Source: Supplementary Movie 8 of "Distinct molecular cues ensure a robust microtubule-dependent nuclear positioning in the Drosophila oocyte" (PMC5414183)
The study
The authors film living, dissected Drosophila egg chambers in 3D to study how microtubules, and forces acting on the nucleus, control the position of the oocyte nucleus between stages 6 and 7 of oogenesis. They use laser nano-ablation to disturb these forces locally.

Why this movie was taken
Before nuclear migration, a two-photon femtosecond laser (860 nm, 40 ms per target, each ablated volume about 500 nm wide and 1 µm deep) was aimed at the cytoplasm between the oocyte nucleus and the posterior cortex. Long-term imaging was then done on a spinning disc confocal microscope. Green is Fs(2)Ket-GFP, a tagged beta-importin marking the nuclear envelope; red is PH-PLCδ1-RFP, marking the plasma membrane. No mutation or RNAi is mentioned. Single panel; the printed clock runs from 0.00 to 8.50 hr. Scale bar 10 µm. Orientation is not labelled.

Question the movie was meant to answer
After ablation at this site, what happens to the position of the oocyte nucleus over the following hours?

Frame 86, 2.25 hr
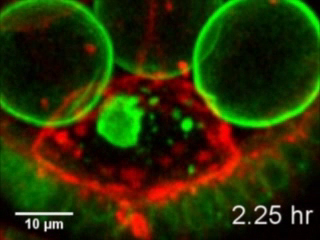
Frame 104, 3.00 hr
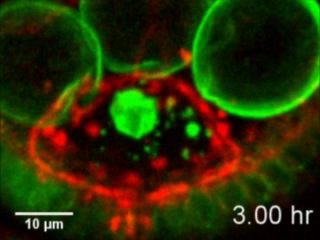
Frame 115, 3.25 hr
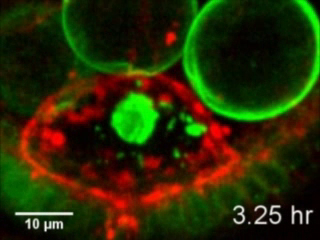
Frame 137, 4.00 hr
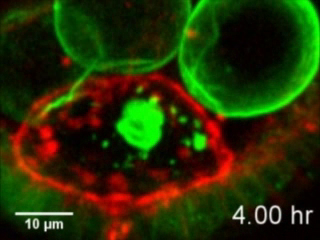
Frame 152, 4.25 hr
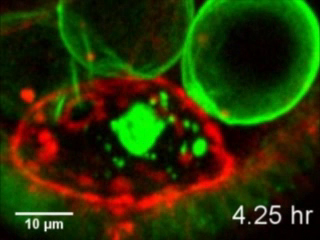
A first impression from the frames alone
Nurse-cell nuclear envelopes go from smooth spheres to buckled, pleated and faceted shells, starting at the oocyte-facing side. Seen: Fs(2)Ket-GFP outlines smooth round nuclei until about 2.00 hr. A small dimple then forms on the oocyte-facing side of one nucleus at 2.25 hr. Inner second contours follow at 3.50-4.25 hr, a thin straight line crosses one nucleus at 4.75 hr, sharp bent pleats are present at 5.25 hr, and the nuclei are faceted by 6.50-8.50 hr. Straight ridges meeting at corners are what a thin shell makes when it has excess surface for its volume. Inference: the nuclei lose volume or gain envelope, and local contact with the oocyte sets where buckling starts. The earlier summary reports similar creasing in companion chambers, one with no ablation mentioned, so the cut is an unlikely cause. Real developmental mechanics (pressure from the growing oocyte, altered nuclear import, changed osmotic balance) and slow decline in culture both remain open.

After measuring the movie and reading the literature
Nurse-cell nuclei dent, then wrinkle, facing the egg
In cultured fly egg chambers, six of six measured nurse-cell nuclei next to the oocyte showed a dent on the side facing the oocyte, in laser-cut and uncut chambers alike, and such nuclei later crumple; the cause is untested.

What cannot be tested comes first. These movies carry no ring-canal marker and no unimaged or fixed control, and the colcemid movie leaves the nurse nuclei out of view. Cause is therefore open.

The nurse cells beside the fly oocyte have very large round nuclei. In the main movie they are smooth until about 2 hr, gain a notch or fold on the oocyte side near 2.25 hr, and end pleated and faceted. That sequence is visual: overlapping planes defeated my fits.

In cleaner companion movies I fitted circles to six nuclei in three chambers. All six were dented at some time, and 51 of 55 dented frames pointed within 30 degrees of the oocyte. Four of the nuclei are in two chambers with no ablation mentioned, so the cut is an unlikely cause. A fourth companion shows it by eye. The one anterior nurse nucleus I could measure kept a smooth posterior arc in 12 clean frames while its two oocyte-side neighbours dented; it is a single, partly visible nucleus.

Some results count against a tidy story. Twenty-one of 76 frames have no dent, often because the plane moved; S13 right is dented in one of four frames. Clean onset was caught in only three of six nuclei. One first dent pointed 64 degrees away, and the last three in S7 bottom pointed 51-65 degrees away.

The reader's volume-loss idea is weakened, not excluded. Both S11 nuclei end with larger sections than at the start, but the right one falls about 6% from its peak while its dent deepens. The smooth part's radius keeps rising, which fits surface outgrowing volume; single sections cannot prove it. One-sidedness suggests a local influence such as microtubules, flow or oocyte contact (inference). Culture decline probably contributes to late faceting, but dents at 0.3 h and 1.0 h, in chambers whose oocyte nucleus still migrates, argue against it as the whole cause.

The paper shows folded nurse nuclei in Figure 2, with notches suggested in Figure 3a. The passages I searched and Figure 1 analyse only the oocyte nucleus; Supplementary Figure 2K,L adds nothing on nurse nuclei.

Of papers I opened, PMC11708215 is nearest and returned nothing on dents. Jackson et al. 2023 (PMC11146749), which I recall as describing nurse-nuclear wrinkling, could not be opened. General wrinkling is probably known; only the early oocyte-facing dent may be new, and that paper may contain it. The deciding test is dent direction in freshly fixed stage 6-8 chambers with ring-canal and microtubule markers.

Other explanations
(1) Laser damage: for, main, S7 and S10 were cut; against, 4 of 4 measured nuclei in two uncut chambers dent. About 3%. (2) Culture decline or phototoxicity as sole cause: for, creasing worsens with time in 5 of 5 movies, no unimaged control, late S7 loses form; against, dents by 0.3 h (S13) and 1.0 h (S11) in chambers whose oocyte nucleus still migrates, and one-sidedness. About 25%; as contributor to late faceting about 50%. (3) Nuclear volume loss: for, S11 right section falls about 6% from its peak, late S7 bottom radius falls 47 to 40 px (poor fits); against, S11 left does not shrink, and both S11 sections end larger than they began. Volume itself not measurable here. About 15% for onset. (4) Pressure or contact from the oocyte: for, correct side, and the anterior nucleus stays smooth; against, dents are narrower than the facing side, and a visible gap often remains. About 20%. (5) Section or projection artefact: for, main movie overlays planes and dents toggle with plane; against, concave outlines in 6 of 6 companion nuclei in a shared direction. About 2% for existence; the apparent time of onset is plane-dependent. These overlap and need not sum to 100%.

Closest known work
Nearest OPENED: PMC11708215 (Bellymount-PT; passages): images oogenesis in the living female and measures nurse nuclear area and histone signal; no passage returned on wrinkles or dents; it cites Jackson et al. Also opened, passages only: PMC12915960 (actin positions nurse nuclei before dumping, much later; no relevant passage returned for deform/wrinkl/indent); PMC8896832 (dynein moves microtubules through ring canals, from its abstract; no match for nurse nuclei), a possible force source. Likely nearest but NOT opened: PMC11146749, Jackson et al. 2023, 'Scaling behaviour and control of nuclear wrinkling' (not in the collection). From memory, unchecked: it images growing nurse-cell nuclei that wrinkle, with an elastic-shell model, and alters wrinkling by osmotic shock and microtubule disruption. Left as possibly new: only the early dent aimed at the oocyte at stages 6-7, and that paper may already show it. PMC9340552: not openable.

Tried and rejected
Fitting the main-movie right nucleus (overlapping neighbour). Late S7 radius as evidence of shrinkage (cropped, crumpled, about half the rays on the circle). Six anterior-arc frames contaminated by a neighbour. Chance odds printed in a check: not used, because directions were partly limited by cropping and one first dent was replaced. Colcemid movie. Movie 9 was not measured because nuclei and planes shift too much. Nine literature searches found no paper on oocyte-facing dents (titles and abstracts only).

